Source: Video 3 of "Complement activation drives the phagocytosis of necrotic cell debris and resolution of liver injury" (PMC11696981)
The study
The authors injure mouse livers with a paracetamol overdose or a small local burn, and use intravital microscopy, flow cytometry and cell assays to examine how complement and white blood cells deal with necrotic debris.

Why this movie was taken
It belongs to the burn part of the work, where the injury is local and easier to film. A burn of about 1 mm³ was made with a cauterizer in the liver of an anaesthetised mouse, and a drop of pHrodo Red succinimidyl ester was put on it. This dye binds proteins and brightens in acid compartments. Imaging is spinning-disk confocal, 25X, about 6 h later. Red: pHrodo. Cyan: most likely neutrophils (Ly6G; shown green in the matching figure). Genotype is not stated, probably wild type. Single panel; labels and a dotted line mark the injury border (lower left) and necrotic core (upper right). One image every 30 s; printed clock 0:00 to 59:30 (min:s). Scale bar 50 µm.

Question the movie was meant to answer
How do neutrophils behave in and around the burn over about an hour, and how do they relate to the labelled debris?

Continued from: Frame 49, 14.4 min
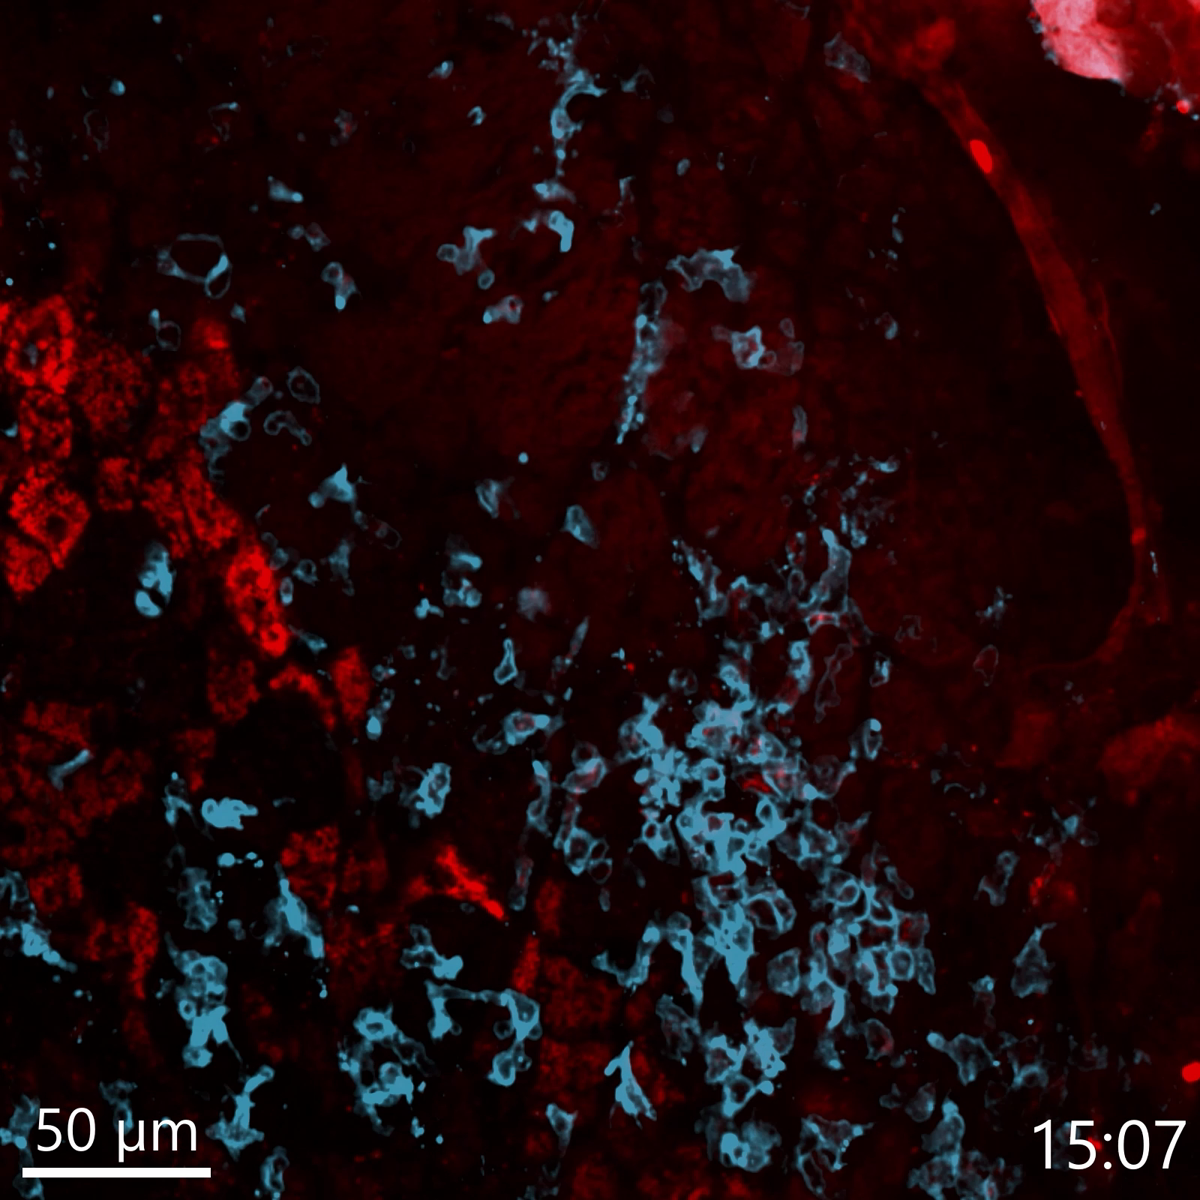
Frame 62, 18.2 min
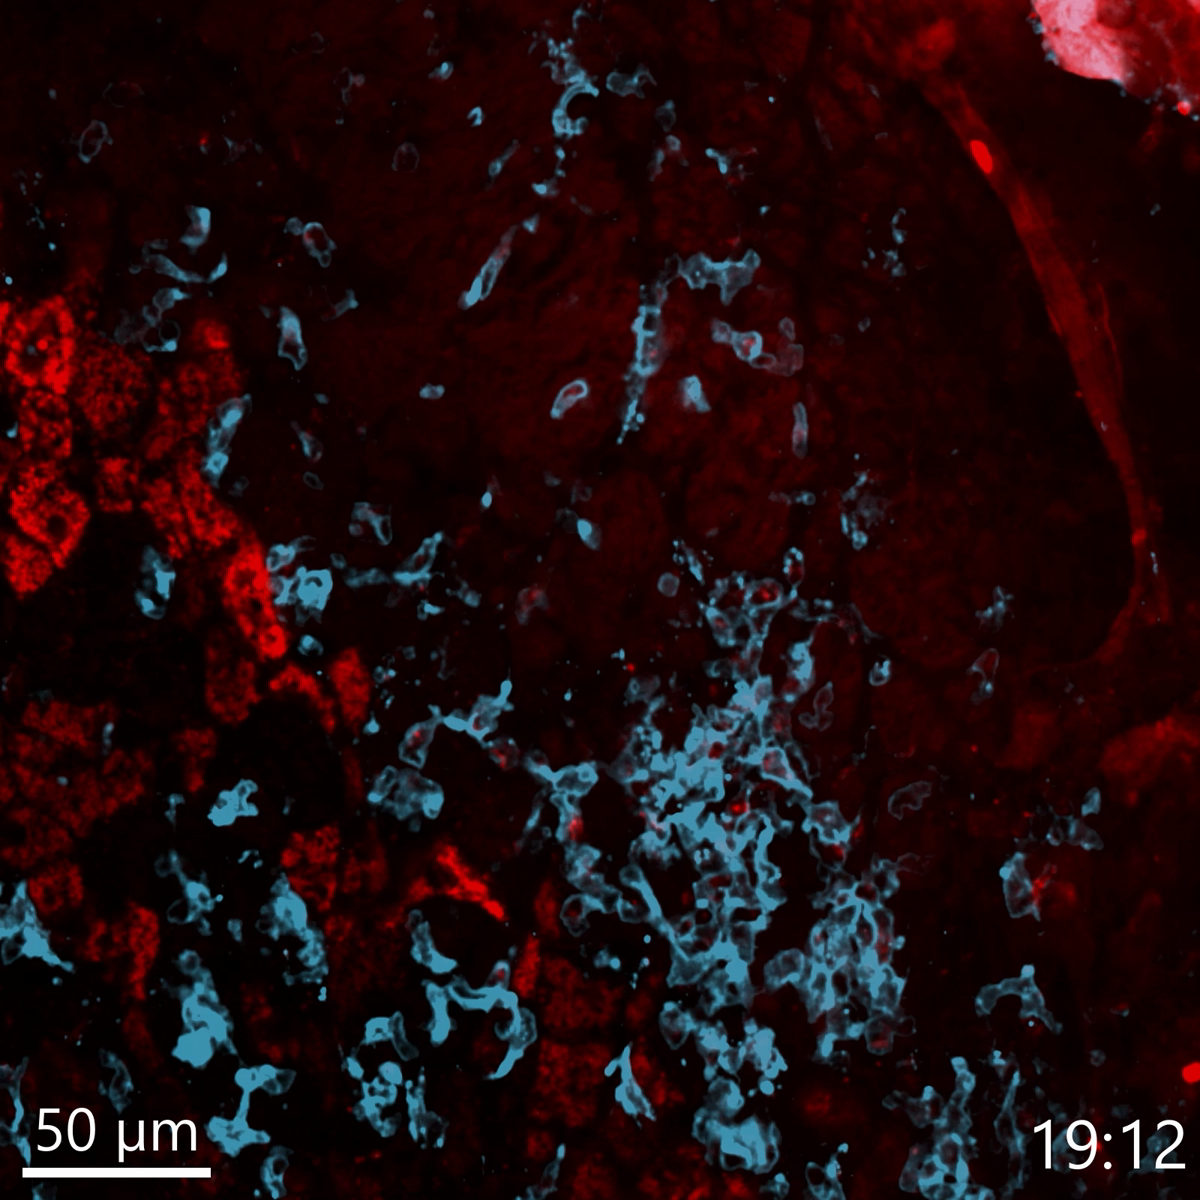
The second swarm is holding and tightening. Its outer cells, still separate rings four minutes ago, now press together, while new neutrophils join on the border side in a branching chain. That fits continued local recruitment balanced by arrest inside the mass. Another small group assembles against a bright pHrodo-positive cell at the border, which keeps its signal, so contact alone does not cause the loss seen earlier.

Debris handling becomes easier to follow. The pHrodo patch beside the swarm, dim and spread within Ly6G outlines, probably condenses into a compact spot over about two minutes, brightens, then shifts roughly 6 µm toward the border with those cells. This weakens the idea of lasting poor acidification and favours a maturing phagosome, though depth could contribute. Inside the swarm, the stretched pHrodo body also becomes small and round, perhaps ingested or broken up. Several neutrophils at the coreward edge now enclose faint spots. The column deeper in the burn still does not move.

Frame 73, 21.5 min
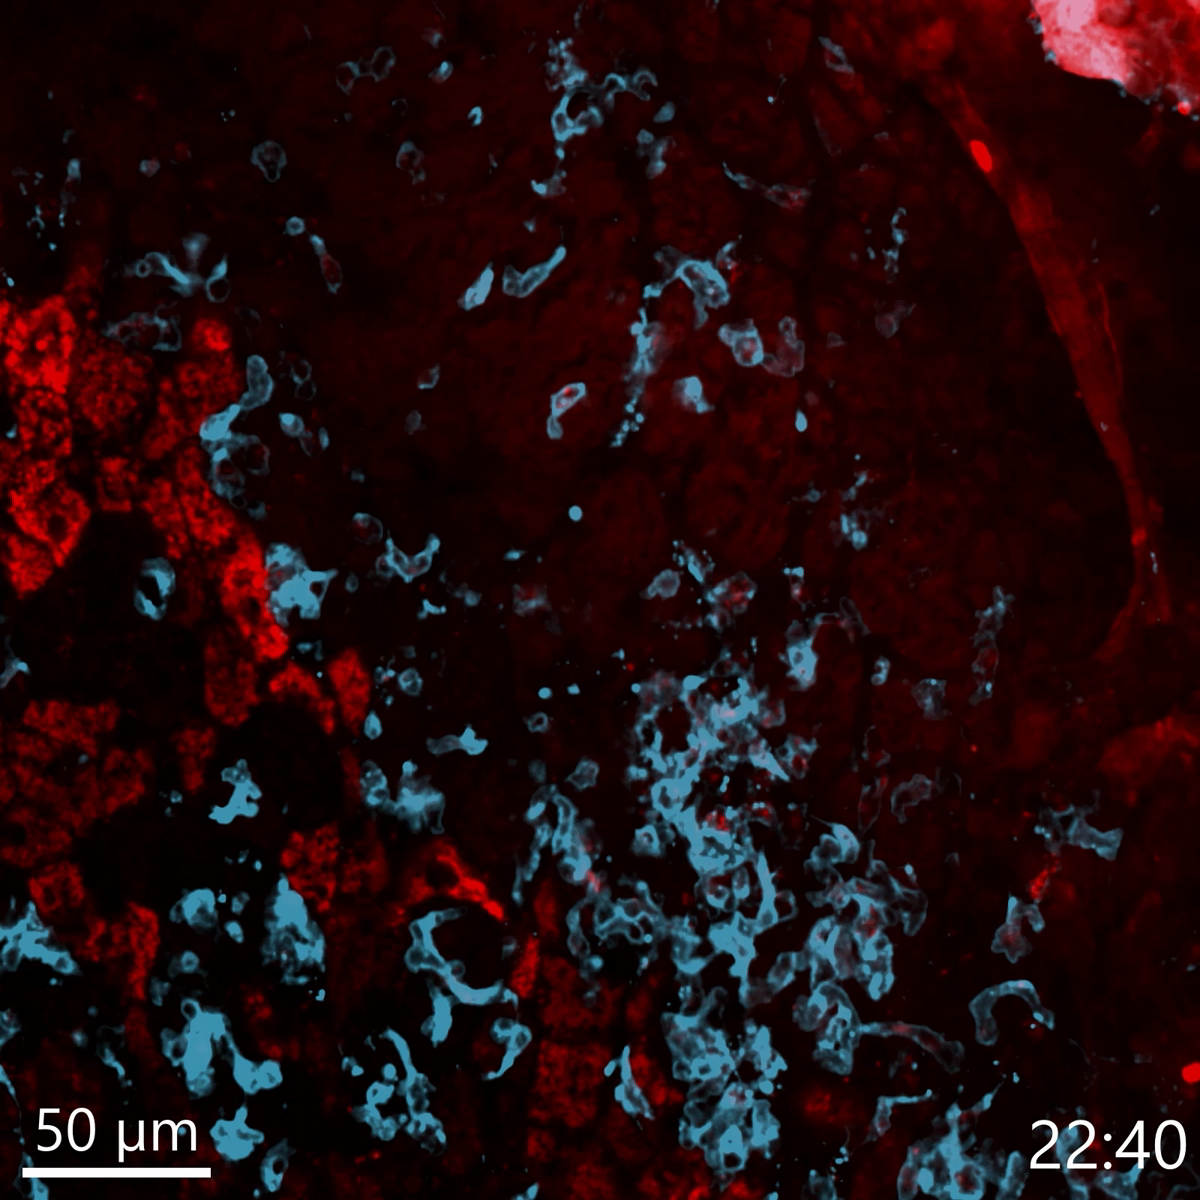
The second swarm is loosening and splitting rather than tightening further. Neutrophils thin out at its coreward edge, and a gap containing Ly6G-positive beads opens inside it, leaving smaller dense groups. Neutrophils elsewhere can desensitise to their own attractants, which could release them here. Meanwhile others gather against border hepatocytes, which keep their granular signal.

Debris handling now looks varied. The pHrodo patch beside the swarm stays almost still for about 1.5 minutes, then travels roughly 12 µm away from the core with elongated Ly6G-positive cells, at a crawling pace that supports carriage. Its signal dims, brightens and dims again, so the earlier inference of a maturing phagosome is less secure; depth or cell overlap may contribute. The pHrodo body inside the swarm barely moves but becomes several spots, suggesting fragmentation. Another patch, deeper in the burn, remains after its neighbouring neutrophil shifts away, showing that contact need not end in removal. A neutrophil deeper in the burn encloses a more distinct pHrodo spot, consistent with uptake.

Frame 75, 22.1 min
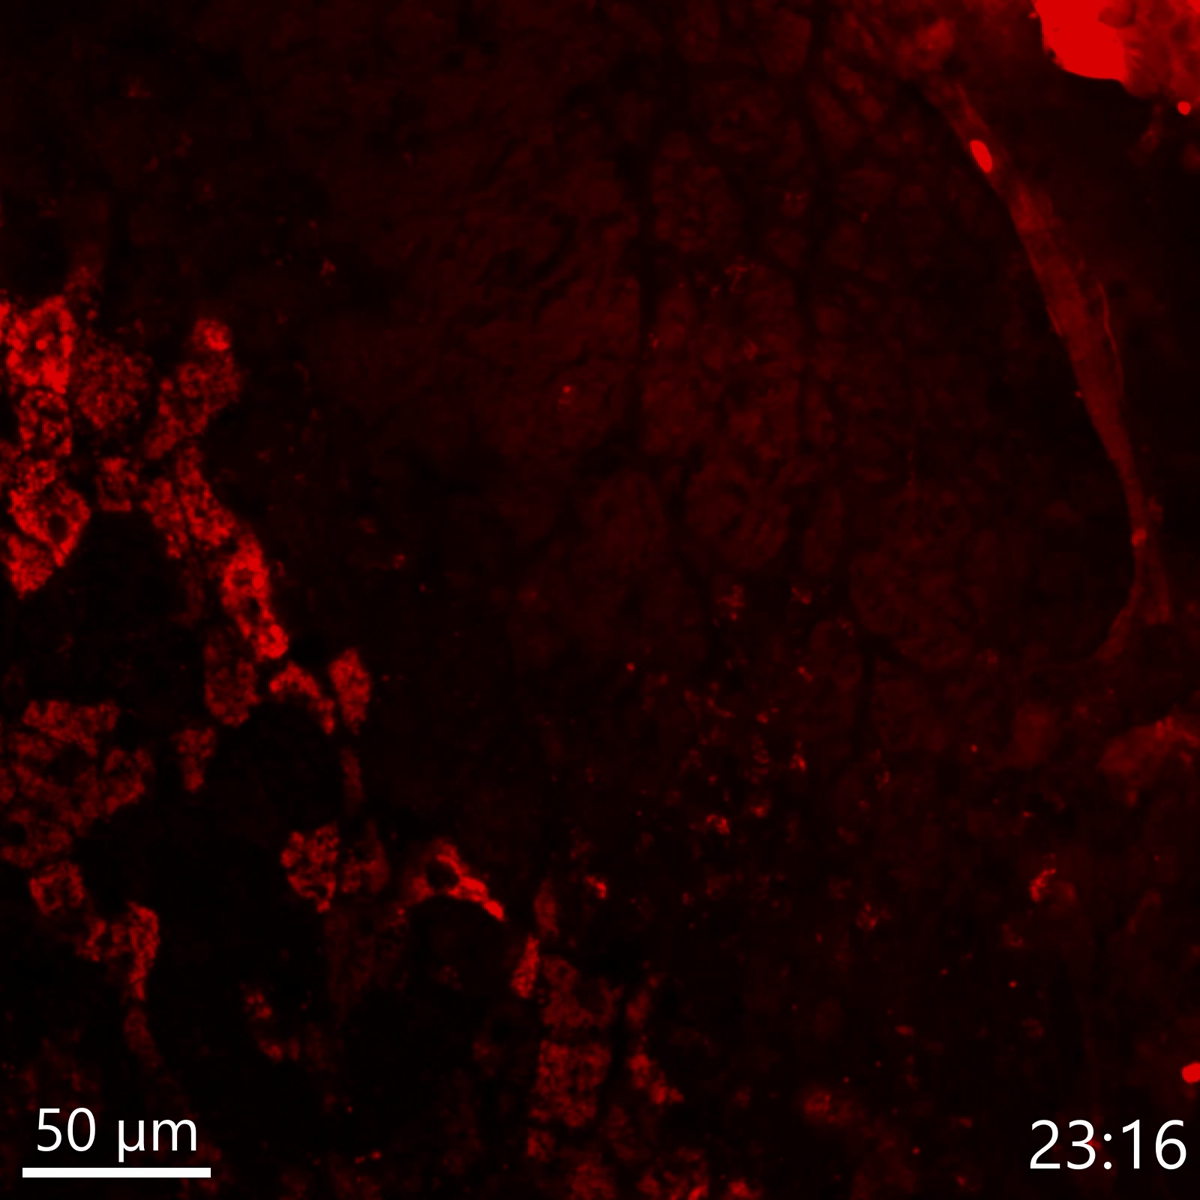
The neutrophils have not left the burn: every Ly6G outline disappears within 17 s, while hepatocytes, debris and matrix stay in place, so only pHrodo is now being shown. No new cell behaviour can be read, but the debris pattern is clearer.

Many small pHrodo spots occupy the second swarm's territory, and scattered ones lie where isolated neutrophils sat moments ago, including the deeper cell that enclosed a distinct spot. The match is only partial. About 40% of spots in the swarm region fall inside the last outlines, little more than the third expected by chance in so crowded a place. Farther in, where neutrophils are sparse, about a quarter do against a tenth expected. This fits uptake by some neutrophils, but leaves room for Ly6G-negative phagocytes and extracellular fragments. On the living side the spots avoid the neutrophils, as expected of hepatocyte granules.

The dead parenchyma keeps faint hepatocyte outlines and dark seams resembling former sinusoids. One seam runs where the stationary neutrophil column was, strengthening the idea that those cells lie in a dead sinusoid.

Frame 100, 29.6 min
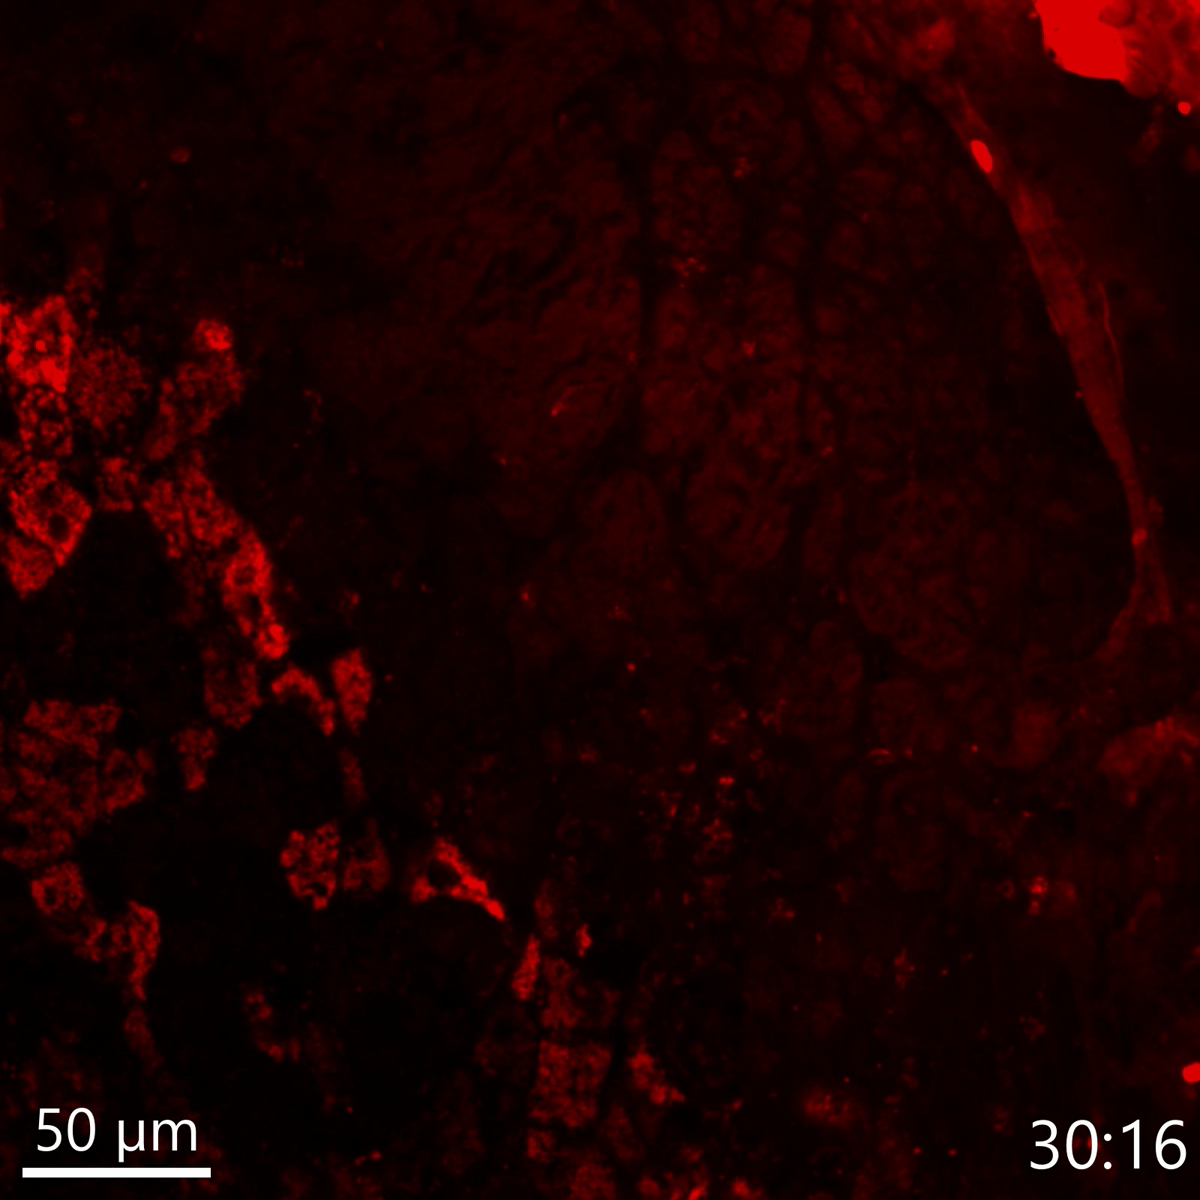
Phagocytes inside the burn are probably carrying acidified debris about, while the tissue around them stays fixed. The clearest case is the pHrodo patch beside the second swarm: over seven minutes it moves about 14 µm toward the border. Most of that comes in a run averaging nearly 3 µm/min, during which it changes from a broken ring to a compact, then elongated body, before slowing near the border hepatocytes. It stays bright, so with its earlier Ly6G overlap it is best explained as cargo in a crawling neutrophil, though no outline now confirms the carrier.

In the swarm's territory, small spots constantly rearrange and the coreward ones become fewer, while those nearer the border increase. Neutrophils shifting borderward, phagosome changes or movement in depth could each contribute. A nearby spot stays put, so not all debris is being transported.

A living-side hepatocyte beside the bright border cells, earlier coarsely granular, now shows only a diffuse glow and then goes dark, the same order as the first border cell. Its neighbours stay bright, which favours lysosomes leaking or losing acidity in single cells. The dead parenchyma is not visibly cleared.

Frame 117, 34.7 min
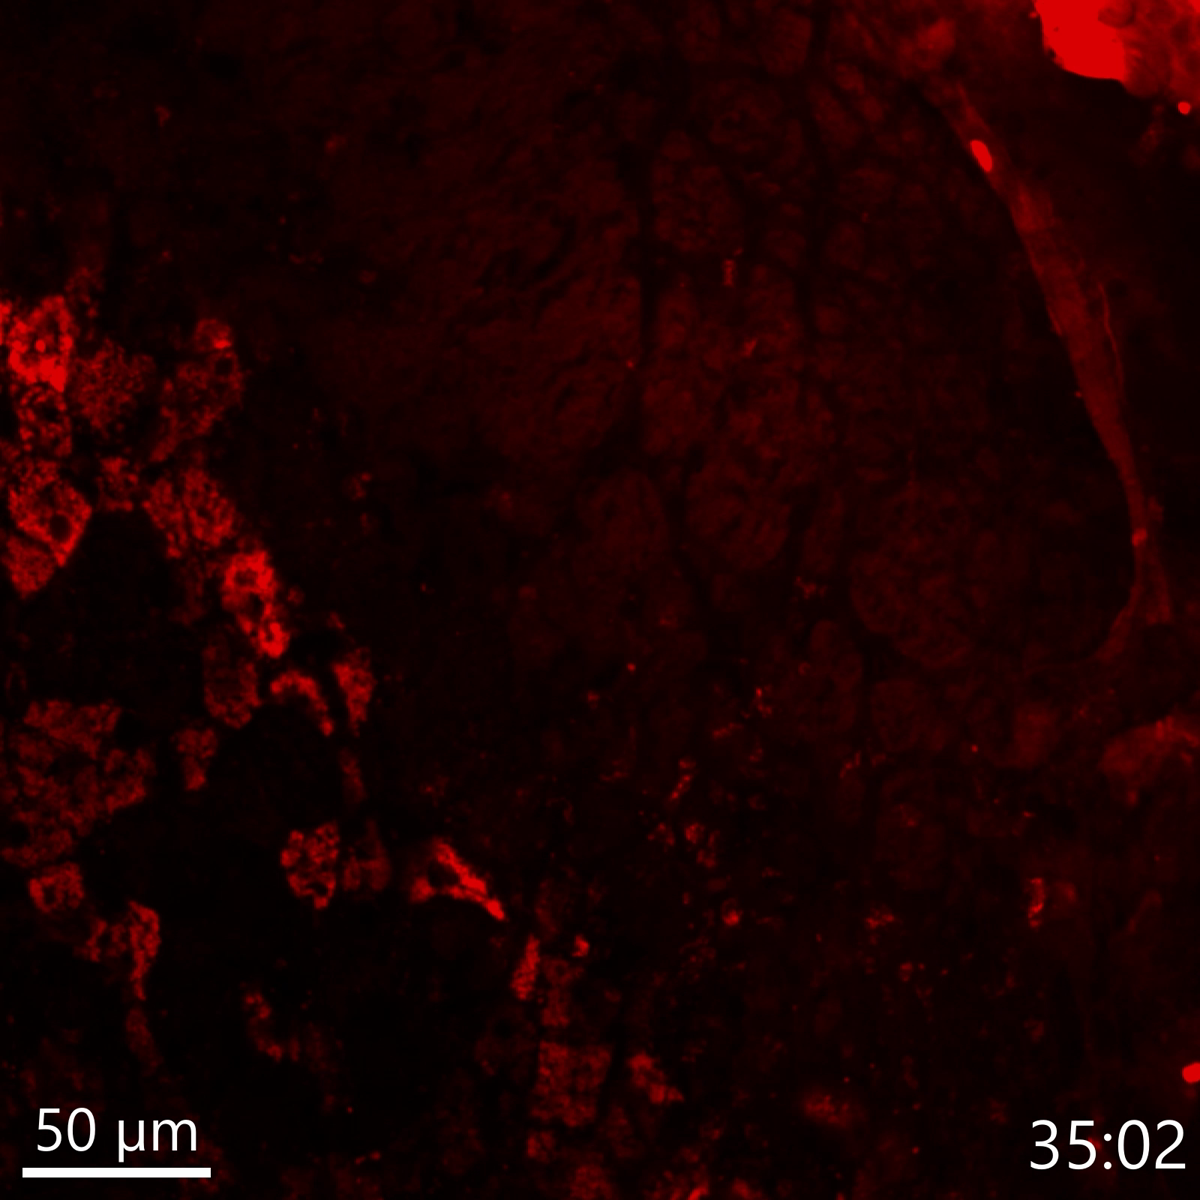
The burn's phagocytes keep moving debris along different short paths rather than clearing the dead tissue as a front. The patch that had been travelling toward the border has essentially stopped beside the border hepatocytes. It changes from elongated to hooked to compact in place and stays bright, as expected if its carrier, probably a neutrophil, has arrested. Meanwhile, a small spot beyond the hepatocytes at the far end of the border moves about 11 µm away from them, at just over 2 µm/min, again a crawling pace. A patch deeper in the burn stretches into a body about 12 µm long with little displacement.

In the second swarm's territory, spots regroup too fast to follow individually, so new uptake cannot be separated from carriage. One spot nearby stays fixed, probably in matrix or an arrested cell.

Two border cells dim modestly while their neighbours stay bright, so slow local lysosomal decline is possible, though slight movement in depth could do the same. The dead parenchyma is unchanged.

